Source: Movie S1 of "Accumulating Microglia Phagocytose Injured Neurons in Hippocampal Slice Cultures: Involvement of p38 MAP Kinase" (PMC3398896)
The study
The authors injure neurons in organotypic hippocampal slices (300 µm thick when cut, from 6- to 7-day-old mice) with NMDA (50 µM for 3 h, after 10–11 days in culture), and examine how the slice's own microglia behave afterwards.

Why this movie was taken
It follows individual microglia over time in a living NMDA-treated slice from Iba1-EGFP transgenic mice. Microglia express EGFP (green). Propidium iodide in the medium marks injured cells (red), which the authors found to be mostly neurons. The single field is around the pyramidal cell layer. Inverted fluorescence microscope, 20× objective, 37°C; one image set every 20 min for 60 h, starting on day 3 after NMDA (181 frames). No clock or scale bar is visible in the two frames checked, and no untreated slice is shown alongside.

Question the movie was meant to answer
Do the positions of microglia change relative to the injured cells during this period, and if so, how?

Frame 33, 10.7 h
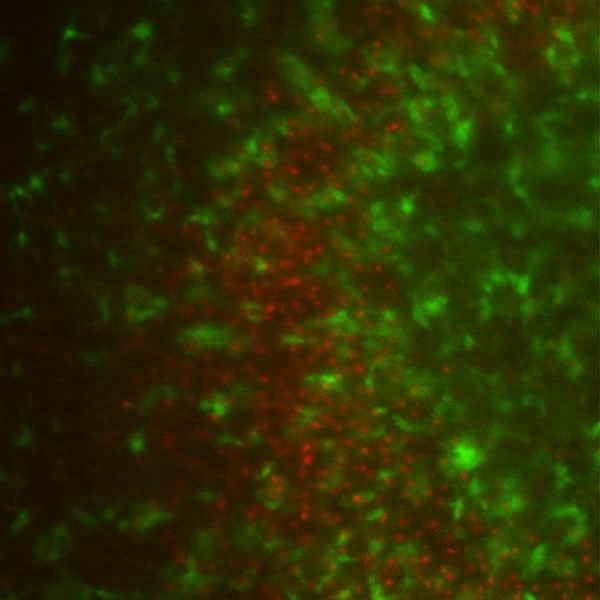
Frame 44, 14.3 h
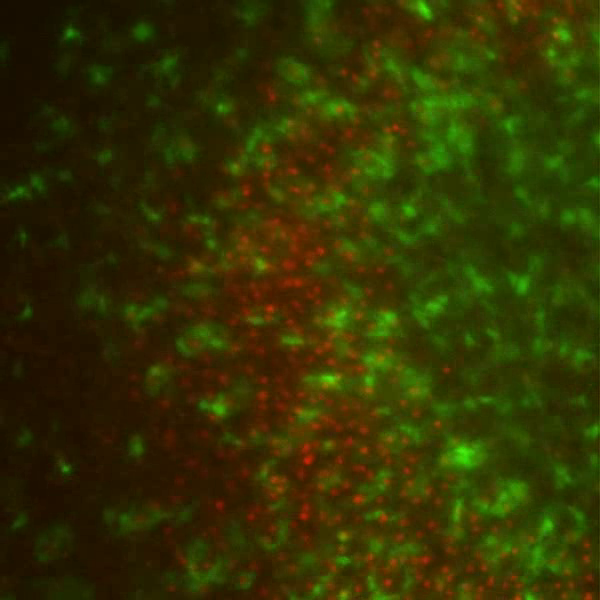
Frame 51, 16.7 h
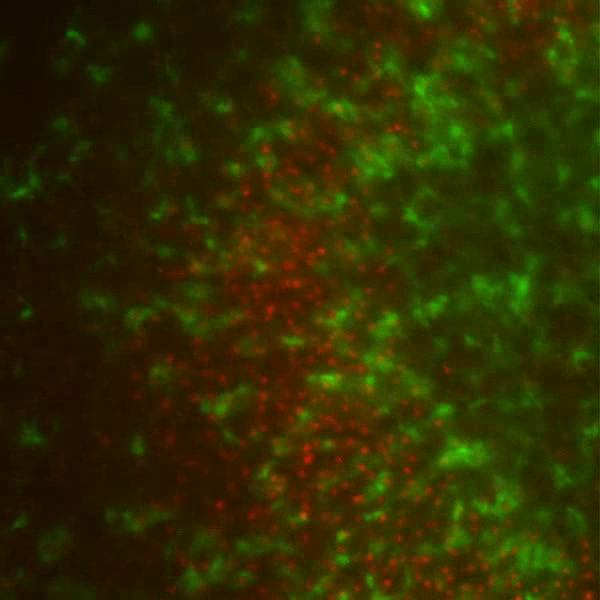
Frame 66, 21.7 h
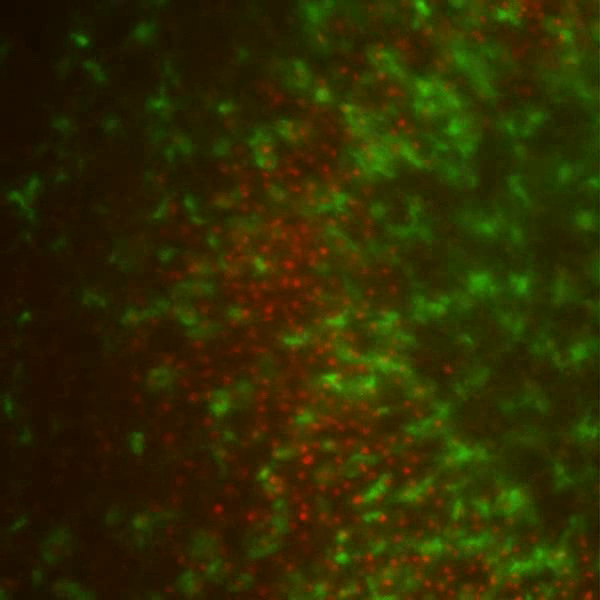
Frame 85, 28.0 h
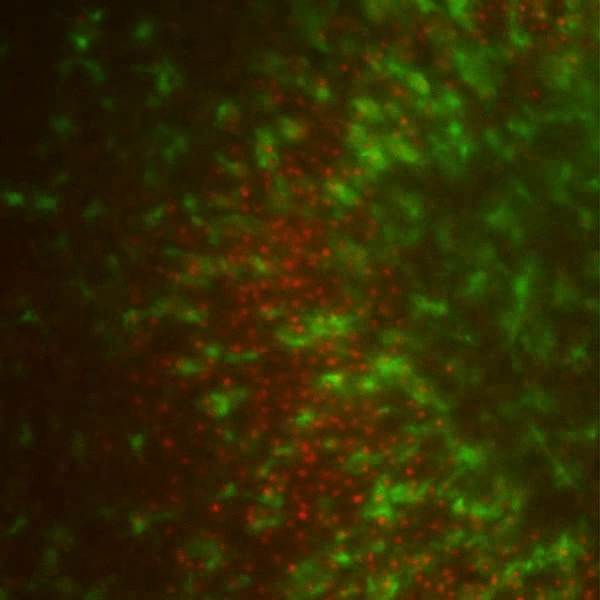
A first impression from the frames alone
A compact microglial cell turns granular and fades, a candidate microglial death. Seen: a bright compact cell at 17.0 h becomes a speckled cluster of small puncta at about the same place by 18.7-20.3 h, dims through 22 h and is not recognisable there at 24 h. Known: dying cells can bleb and fragment, and cytosolic EGFP is lost when membranes fail. Inference: death on the flanks would explain part of the one-third loss of flank EGFP area without migration, so some of the apparent shift toward neurons may be selective survival. Retraction into several processes or departure in depth is also possible.

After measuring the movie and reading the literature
Microglial cell rounds, turns speckled, but persists
One microglial cell beside the injured neurons briefly rounds up and then turns speckled and dimmer, but a cell body stays visible at the same spot for about another 13 hours with no lasting dead-cell dye signal, so this single case is better read as a change of shape than as a death.

What could not be tested comes first. The movie has no nuclear, mitotic or caspase marker and no depth, so the cause of the change is open, and identity of the cell after 21 h rests on its position. The finding is one cell.

The flagged cell is real and is best matched by one at (410,214) px in the concave neuropil. It was compact there from the first frame. At 17.0-17.3 h it brightened and rounded, and at 17.7 h it was a dimmer chain of about three lobes. The flash is in the top 0.54% of flank blob-frames, without drift or a field-wide focus change. The lobed look is less special: the same count gives four lobes just before the flash, and a neighbouring cell turned granular and then compact again.

The death reading rests on the cell being gone at 24 h, and in this one cell it is not. EGFP fell back to about its pre-flash level without abrupt loss. It dimmed to under half by 22.7 h, which does count for death, and then recovered, perhaps helped by neighbours. A soma-sized peak stays in place without a gap from 17.3 to 30.0 h. The soma gained no lasting PI; a weak red spot beside it lasted from 22.3 to 24.0 h, but one flank window in ten is that red. A replacement cell and a PI-negative apoptosis cannot be excluded, so I leave death at about 0.15.

I first favoured mitotic rounding, because two other flank cells round and are then seen as two bodies. Those were picked by eye. An automatic count did not back it: among in-place brightenings with one lobe before, 9 of 25 had two or more after, against 169 of 598 steady control blob-frames. Brightened blobs were also followed for 38 frames or more less often, 14 of 55 against 713 of 1,155, though many of these are crawling cells. Division is therefore about 0.25, and simple contraction and re-spreading about 0.5.

Figs 3A and 3B do not show the event. Fig 2 shows EdU-labelled microglia in both regions, equal with and without NMDA. Fig 1D shows no radiatum loss at day 4, though the authors warn that raised Iba1 may mask one. The nearest paper found caspase-3+ and Ki-67+ microglia in NMDA-lesioned slices. The idea that selective flank death creates the apparent migration was not tested here, and this cell does not support it. The result is ordinary and scores low.

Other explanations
1. Death by blebbing, with the later soma a replacement, about 0.15. For: beaded look, dimming to frame 69, faint red at 22.3-24 h, neighbours within about 25 px at frames 65-81. Against: gap-free peak, no abrupt EGFP loss, no lasting PI. A whole-field PI scan finds 25 new spots, so new PI is detectable; a stricter flank-only scan found 0, so the flank has no positive control. Early apoptosis can exclude PI.
2. Division, about 0.25 (inside the survival figure). For: rounding for 1-2 frames; two hand-picked flank cells give two bodies afterwards, (445,300) from frame 11 to at least 21 and (517,160) through frame 64. Against: the automatic count above shows no clear excess; (517,160) already shows two peaks before and during the flash; three unequal lobes here.
3. Local depth or overlap change in widefield, about 0.1. For: NA 0.45, no z. Against: field sharpness flat.
4. The speckled neighbour at (480,305) was meant. It is round at 37-39, granular at 50-58, compact at 60-66, then elongates and shifts: granular looks are reversible in 1 of 1 neighbour checked.

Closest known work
PMC3430572 (opened, passages), nearest: NMDA-lesioned hippocampal slices, microglial cleaved caspase-3 raised between 24 and 72 h (dip at 36 h) and Ki-67 raised at 12-48 h. Same lesion, both fates; fixed tissue, dentate gyrus, while this frame is about 90 h or later.
PMC5263237 (opened, passages): live division and disappearance of microglia in adult mouse brain; same fates, no lesion.
PMC3398896 (source, opened): EdU+ microglia, no filmed fate.
PMC7982483 (opened, passages): review of microglial live imaging.
PMC8836225 (abstract only): microglial shape change in slices after OGD.
What is left as new: only that one cell was filmed changing shape; no new biology.

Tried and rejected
Drift, field-wide focus change, frozen frames, saturation: not the cause. Lasting PI entry at the soma: none. Division as the leading reading: lowered from 0.45 to 0.25 after the automatic count, 9 of 25 v 169 of 598. Transient-brightening search: many hits are crawling cells, so no event rate is given. Flank PI scan: 0 hits, no positive control there. One script gave no output and was rerun as checks.

